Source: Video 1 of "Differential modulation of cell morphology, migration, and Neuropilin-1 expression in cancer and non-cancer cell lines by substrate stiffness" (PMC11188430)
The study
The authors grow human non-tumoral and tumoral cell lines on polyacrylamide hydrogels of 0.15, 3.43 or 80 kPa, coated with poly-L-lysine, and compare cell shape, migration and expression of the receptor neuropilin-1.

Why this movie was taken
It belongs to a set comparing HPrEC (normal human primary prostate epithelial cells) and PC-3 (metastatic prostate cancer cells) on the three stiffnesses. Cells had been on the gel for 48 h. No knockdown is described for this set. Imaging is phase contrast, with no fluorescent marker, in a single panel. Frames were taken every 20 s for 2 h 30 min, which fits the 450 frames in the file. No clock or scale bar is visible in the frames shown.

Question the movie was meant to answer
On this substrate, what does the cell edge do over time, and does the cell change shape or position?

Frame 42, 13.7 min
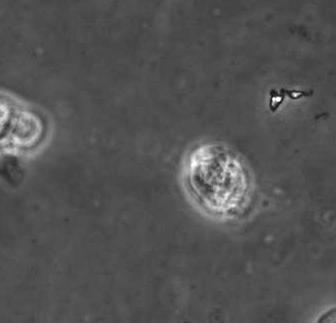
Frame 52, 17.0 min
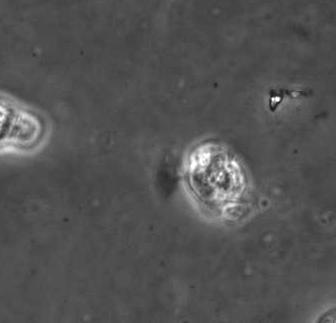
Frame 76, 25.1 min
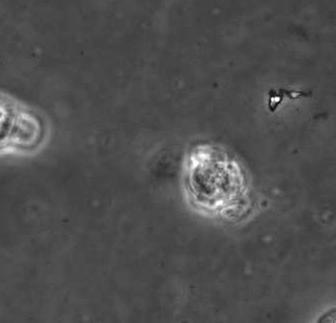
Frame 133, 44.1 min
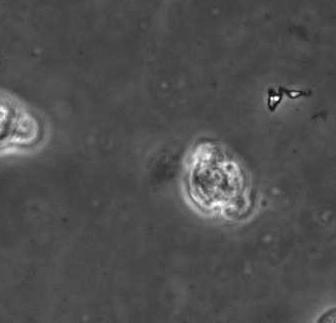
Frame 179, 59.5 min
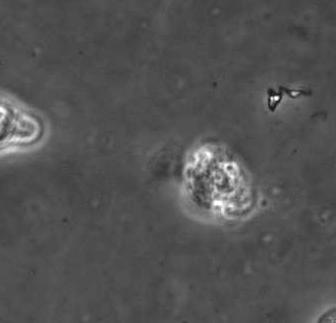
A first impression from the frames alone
The same stretch of cortex swells and recoils at least six times over tens of minutes. Seen: the outer limit moves out near 20, 35, 60, 89 and 119 min and again from 135 min. It draws back in between, by about a twentieth to a tenth of the cell's width, and a granule-poor fringe or pocket often accompanies the outward phase. Established: typical blebs in other cells grow and retract within one or two minutes. Inference: a slower process may set this rhythm, such as Rho/myosin contraction cycles, slow cortex rebuilding or volume regulation. The intervals seem to lengthen, from about 15 to about 25 to 30 min, but there are too few cycles to call it an oscillator.

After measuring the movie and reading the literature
One cell edge bulges slowly, again and again
In one rounded prostate cell on a very soft gel, one side of the edge bulged and drew back about five times in two and a half hours, each bulge lasting roughly 8 to 18 minutes, but there is no evidence of a clock-like rhythm and other parts of the same cell bulged too.

The tests that matter most for the stronger claim came out negative or cannot be run. The rhythm is no stronger than correlated noise (p = 0.27 for the pocket, 0.59 for the edge), with a test not calibrated on a known rhythm. Myosin, cortex, volume and viability cannot be read from unlabelled phase contrast, and there is only one such cell.

A cell that cannot grip a very soft gel stays round and tends to bleb. The supplement confirms a normal prostate epithelial cell on 0.15 kPa, and Fig 3A shows this same cell with arrowheads calling its bulges blebs, including on the lower flank.

What is seen: with the movie registered to dust, the flank moves out and back while the right margin mostly thins. Five pocket dips fall at 19, 35, 64, 89 and 120 min; edge peaks alone recover four of those five plus one at 7 min. The edge moves 1.5-5 px, about 2-7% of cell width, and events last 8-18 min at half height. Slow focus proxies correlate weakly with the pocket.

What speaks against the first reader's version: the site is a favoured sector, not one fixed stretch, since swellings shift within about 90-145 degrees and no narrow sector recovers all five. The upper edge swells more, and the lobe and left side swell too. Flank edge variability (1.03 px) barely exceeds that of the right margin (0.85 px), and fast changes of the two are correlated (-0.45), which is focus flicker. The last dark pocket comes with a focus and stage jump; only the creep from 128 to 145 min counts as an unfinished sixth event. Apparent alternation with the lobe fails a shift test.

The slowness is the remaining interest. Human embryonic stem cell blebs grow in 8 s and retract in 22 s; apoptotic ones take 64 s on average to retract, some over 6 min. But the PC-3 cell on the same gel has bulges with a median of 5.5 min and a range up to 10.3 min, so three of the five flank events are not unusual beside it, and smoothing favours slow events in both.

The most economical account is slow, irregular bleb-type bulging in one poorly attached, possibly ailing cell. That the cortex is weak there is inference. The source paper already reports blebs in this cell; only their duration and return to a sector are left as new. Many cells at fixed focus with actin, myosin and viability labels would settle it.

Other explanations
(a) Slow Rho/myosin or volume rhythm (first reader): about 7%; for: later intervals 25-30 min; against: p = 0.22-0.59, other margins swell at other times. Mechanism untested.
(b) Failing or dying cell: about 18%; for: few HPrEC on this gel protrude (about 4% bleb-only, read by eye from Fig 3B), granular interior, apoptotic blebs retract slowly (64 s mean, some not by 6 min); against: reversible shape for 2.5 h, no fragmentation seen. Viability cannot be tested here.
(c) Focus/stage artefact for everything: about 3%; against: locality and weak slow correlations; for: fast correlation -0.45 with the right margin and the final pocket, which it does explain.
(d) Rocking of the cell body or a lamella at its underside: about 7%; the right margin shows no cyclic counter-movement, but one focal plane cannot exclude tilt.
Pressure exchange with the lobe was tested and failed: r = -0.27 to -0.28 at lag 0, matched or exceeded by 42-52% of circular shifts.

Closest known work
Nearest: PMC11188430 (source; passages and Fig 3 opened): same cell, swellings already marked as blebs; left as new are only the timing (8-18 min half-widths) and return to a favoured sector, in one cell. PMC6414319 (opened): dynamic blebs 8 s formation, 22 s retraction; apoptotic 64 s, some not retracted by 6 min; same kind, much faster, other cell type. PMC4709586 (opened): actomyosin droplets deform repeatedly for tens of minutes as a non-periodic Poisson process; reconstituted, about 8 s relaxation. PMC4632591 (passages opened): model of cyclic bleb expansion and retraction. PMC11607095 (passages opened): review; new blebs usually form shortly after the cortex repolymerises. PMC5532237 (abstract opening only): bleb sites favoured at concave regions, in Dictyostelium. PMC4328143 (abstract opening only): stable-bleb cells, polarised and motile, so different. The search was limited to 8 queries of openly licensed abstracts, so slow blebs may well be in print elsewhere.

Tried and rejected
Registering to the fixed particle: it drifts about 4-5 px vertically relative to dust as its focus changes; dust used instead. Lobe/flank antiphase: not significant. Periodicity: not significant. Pocket darkness as sole evidence: focus-sensitive. First PC-3 segmentation failed around 125-139 min; redone with per-frame background. Left neighbour: swelling near 8-16 min, then no obvious cycle; mostly outside the frame. Not run: spectral test on a planted rhythm; same edge detector on both cells; a test of sector preference against all margins. Cannot be run on these data: viability, cortex, volume, second cell.

